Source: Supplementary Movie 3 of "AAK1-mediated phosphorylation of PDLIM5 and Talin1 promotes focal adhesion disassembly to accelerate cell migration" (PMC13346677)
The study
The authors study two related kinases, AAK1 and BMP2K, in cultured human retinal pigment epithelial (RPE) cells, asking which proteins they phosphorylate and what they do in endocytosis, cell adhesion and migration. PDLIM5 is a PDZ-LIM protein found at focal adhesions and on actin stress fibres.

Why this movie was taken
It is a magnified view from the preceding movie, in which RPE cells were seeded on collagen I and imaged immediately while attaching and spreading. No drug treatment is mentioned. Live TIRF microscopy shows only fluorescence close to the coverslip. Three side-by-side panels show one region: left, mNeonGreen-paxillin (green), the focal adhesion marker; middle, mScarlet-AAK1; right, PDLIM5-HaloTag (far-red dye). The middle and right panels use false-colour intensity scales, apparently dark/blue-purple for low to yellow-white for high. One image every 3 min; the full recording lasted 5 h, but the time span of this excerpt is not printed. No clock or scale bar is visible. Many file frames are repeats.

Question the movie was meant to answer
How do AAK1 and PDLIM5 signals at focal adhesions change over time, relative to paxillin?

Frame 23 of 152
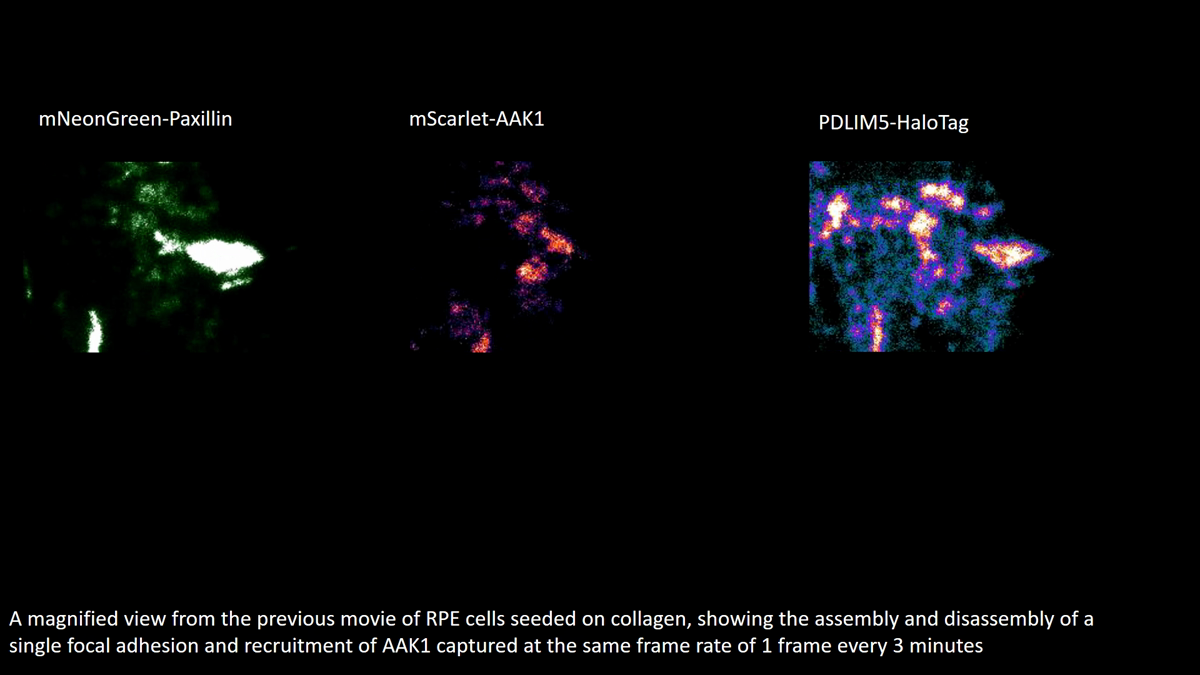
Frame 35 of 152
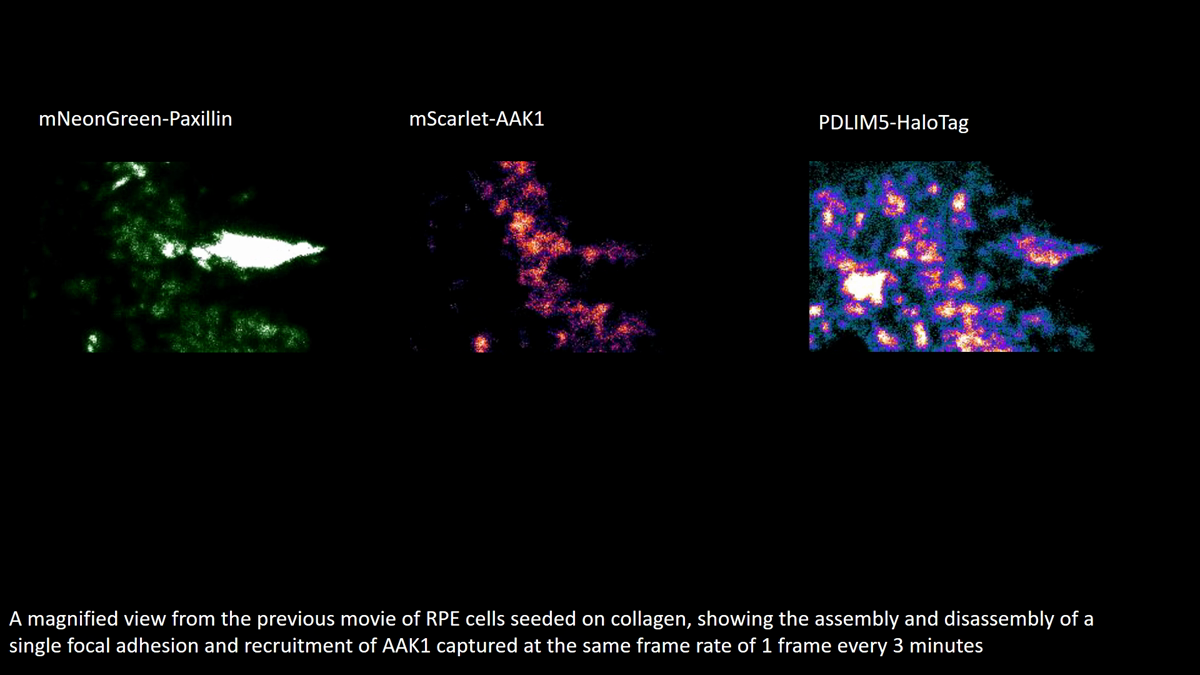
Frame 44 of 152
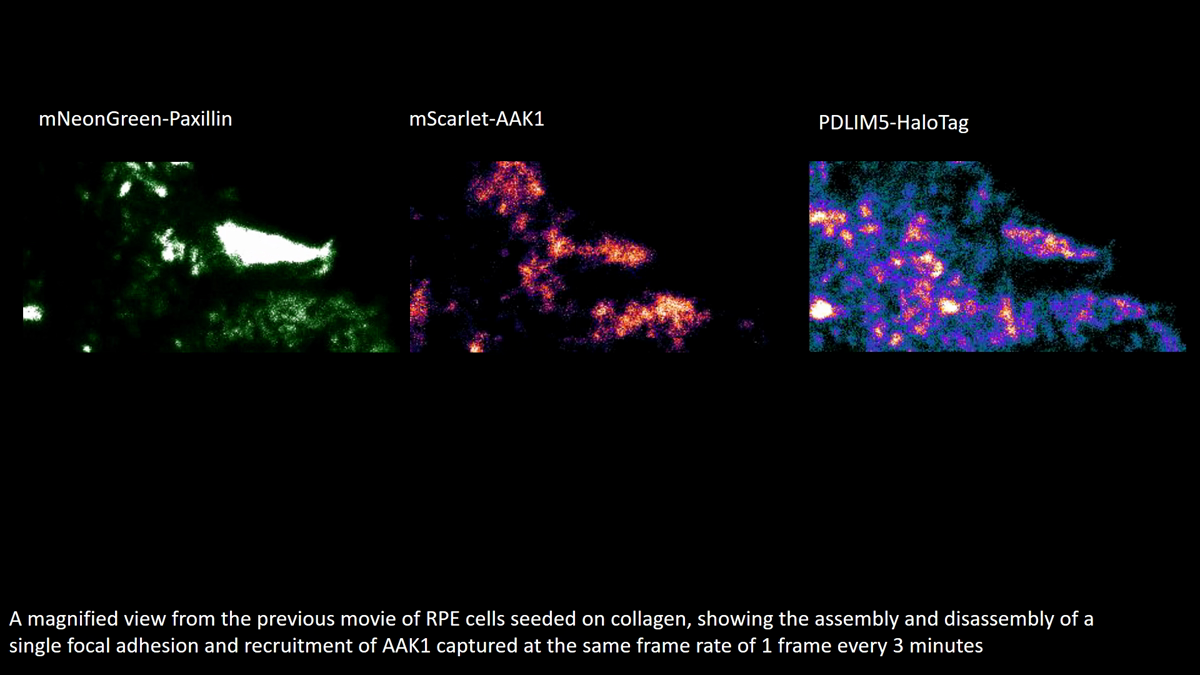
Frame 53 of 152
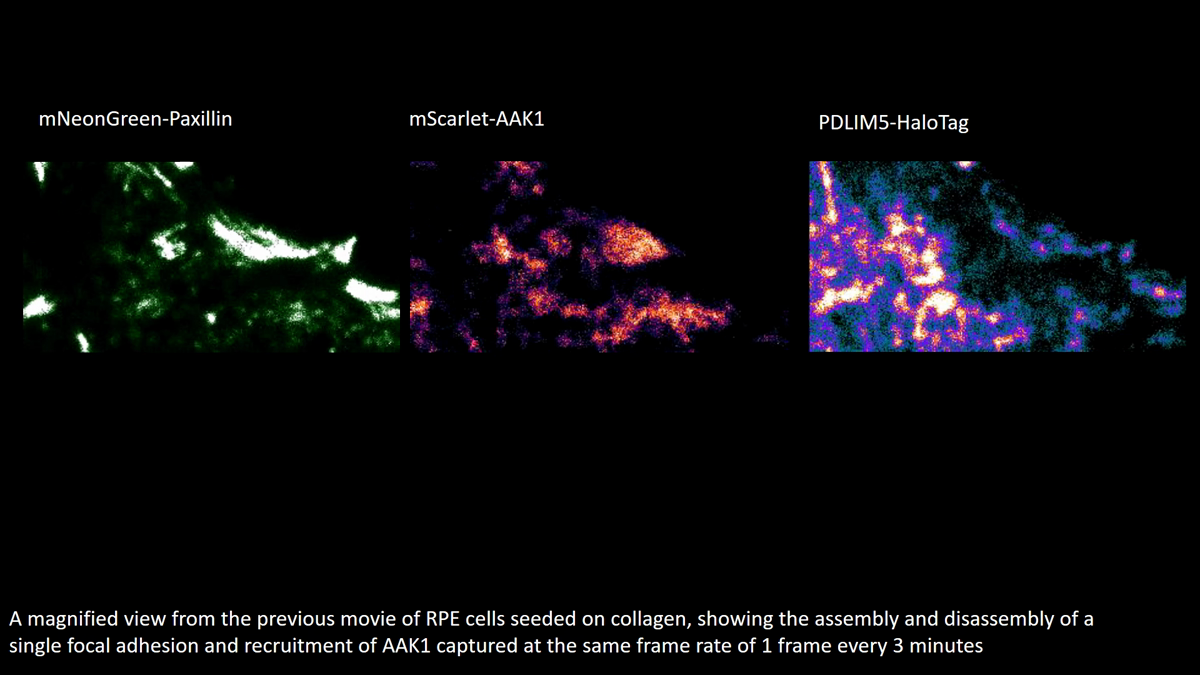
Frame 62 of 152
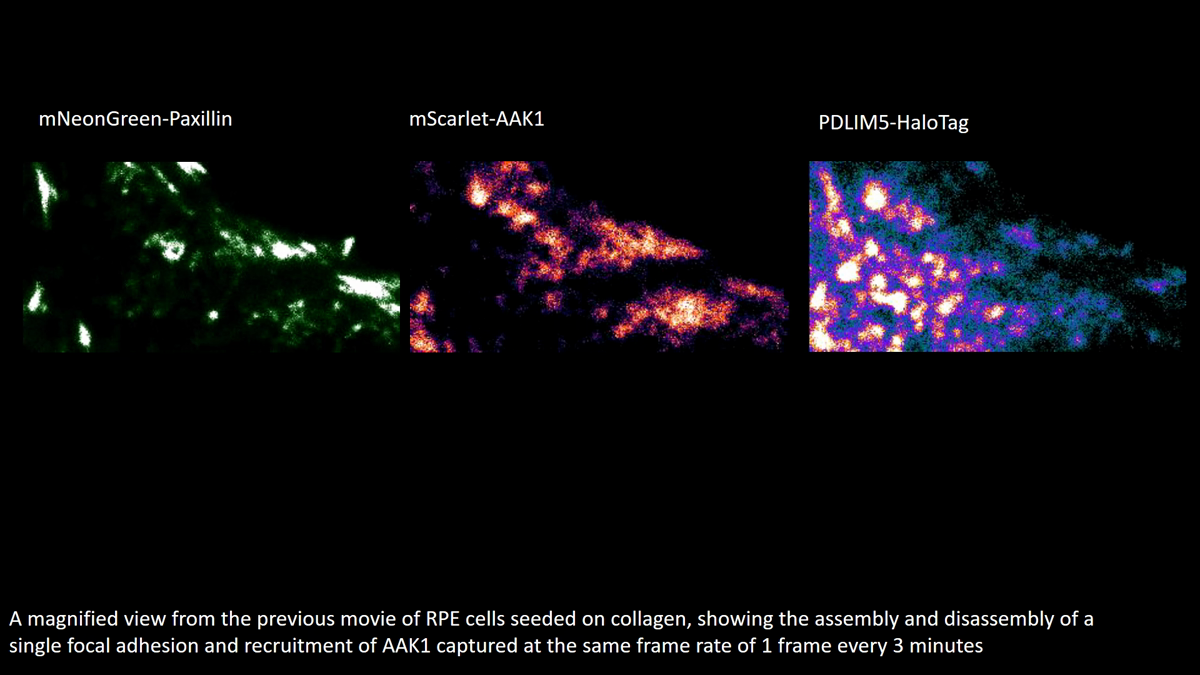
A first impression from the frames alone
Order of PDLIM5 loss and AAK1 entry changes along a single adhesion. Seen: at the cell-facing end PDLIM5 weakens before AAK1 is strong; in the middle AAK1 enters while PDLIM5 and paxillin are still high; in the outer third PDLIM5 and paxillin fall while AAK1 is still barely detectable. AAK1 advances from the rear toward the tip. Inference: the adhesion is not one unit with one switch. An AAK1-occupied zone may spread, while a separate loss of mechanical or actin coupling weakens the outer part. This argues against AAK1 visibly triggering every local loss, though low AAK1 below the display threshold is possible.

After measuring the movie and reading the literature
Kinase creeps along one adhesion; PDLIM5 fades separately
In one cell adhesion (1 of 1 measured), the kinase AAK1 moves from the inner end to the tip over about 30 minutes while its partner PDLIM5 fades early at the inner end and almost at once in the middle, so which comes first depends on position there; the order at the tip is too weak to call, and AAK1 moves outward in a neighbouring part of the cell with no large adhesion too.

The finding rests on 1 adhesion in 1 movie, and the only other movie measured does not support it as a common pattern. The tests that would settle it, raw traces by position over many adhesions with AAK1 inhibition and a force or actin reporter, cannot be run on these files.

What is seen: the movie holds 26 images over about 75 min, then loops. After approximate inversion of the false colours and a registration check, AAK1 reaches half its maximum at the inner end at frame 38 and at the tip at frame 68. PDLIM5 falls to half at frames 29-32 at the inner end and 50-53 over the middle. AAK1 thus follows PDLIM5 loss by 6-9 min in the three inner bins and precedes it by 4-6 min in two middle bins. Bins 1-2 keep their sign in 11 of 12 threshold settings and bins 4-5 in at least 11 of 12. In the outer part AAK1 trails in only 8 of 12, mostly by one or two images, and PDLIM5 at the tip is close to the floor. That third of the observation is weak.

Several measurements go against a clean reading. The upper half of the adhesion does not reproduce the order. AAK1 and PDLIM5 are anticorrelated only until frame 47 and become positively correlated by 59. PDLIM5 also falls in the neighbouring arm of the cell during the adhesion's drop, although it rises in the cell body.

The cause is untested. AAK1 also moves outward through that arm, which has no large plaque, at 0.37 µm/min against 0.15 along the adhesion. The simplest account is an AAK1-rich region following the spreading cell, with some adhesion binding, over a plaque that is ageing. In Movie 2, 476 radial profiles show no inward AAK1 offset once flanking signal is removed (47% inward), though raw AAK1 falls towards the edge; this tests position, not timing. Touching cells with opposite AAK1 and PDLIM5 brightness keep cell overlap open, because the crop could not be located. That AAK1 does not visibly trigger every local loss holds for the inner end of this adhesion as displayed; mechanical uncoupling is not measured.

The source shows this adhesion in Fig. 6b but analyses whole-adhesion means in Fig. 6c. The nearest opened paper, PMC7841166, reports uneven composition along adhesions for other proteins. What remains new is AAK1 and PDLIM5 order by position, in one adhesion.

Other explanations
1. Local causal wave: AAK1 spreads through PDLIM5-rich plaque and releases PDLIM5. For: in the middle, AAK1 rises before PDLIM5 falls (2 of 10 bins). Against: at the inner end (3 of 10 bins) PDLIM5 falls first; the middle PDLIM5 drop is near-synchronous, not a wave. About 15%.
2. Two overlapping cells: Movie 2 contains touching cells with opposite AAK1 and PDLIM5 brightness, so an AAK1-bright cell could slide under a PDLIM5-bright one. Against: AAK1 takes the adhesion's wedge shape. Untested, since the crop could not be located. About 15%.
3. Display clipping: low AAK1 is black, so the front may be a threshold contour of a rise on a gradient. For: outer order fails in 4 of 12 settings. Against: inner and middle signs hold in at least 11 of 12 for four bins. About 15% as the whole account; a likely part of the outer third.
4. Regional PDLIM5 change (lamella thinning, cell-wide redistribution) rather than loss from the plaque: arm PDLIM5 falls in the same images. Not excluded; it can coexist with the best reading.
5. Misregistration and repeated frames: tested, insufficient. Global bleaching: body PDLIM5 rises. Local defocus of PDLIM5 alone is not fully excluded.

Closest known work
Nearest paper opened: PMC7841166 (passages): composition differs along the adhesion, with paxillin protruding at the edge-facing head and zyxin/VASP at the cell-facing tail. Same kind: axial heterogeneity. Differs: other proteins, no AAK1 or PDLIM5, no order of loss in the passages read. Left as new: the axial position of AAK1 and PDLIM5 over time in 1 adhesion.
PMC13346677 (source, opened): same adhesion; mean order PDLIM5, then AAK1, then disassembly; no axial position.
PMC6639384 (opened, passages): stably bound paxillin and vinculin mostly in the proximal half (69% and 75%); cites zyxin/VASP leaving disassembling adhesions before paxillin/vinculin.
PMC4935953 (opened, passages): FAK and Src order over time at single adhesions, per adhesion rather than per position in passages read.
PMC3767655 (abstract only): components leave at different rates after Rho-kinase inhibition.
PMC11217342 (abstract only): centripetal sliding before disassembly; different setting.

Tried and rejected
Misregistration: 0-2 px. Loop and repeated frames: removed. Bleaching: body PDLIM5 rises, but the arm's falls with the adhesion, so a regional change remains possible. Upper/lower split: the lower half keeps the pattern with the bin-3-to-5 sequence +7, -4, -6; the upper half does not (+7, -18, -5, +1, -1, +2, +3, two undefined, +22), with weak signal. Locating the crop in Movie 2: low or inconsistent scores, and one search invalid with scores above 1. Movie 2 axial test: negative; no known axial offset was available as a positive control, so its sensitivity is unproved.

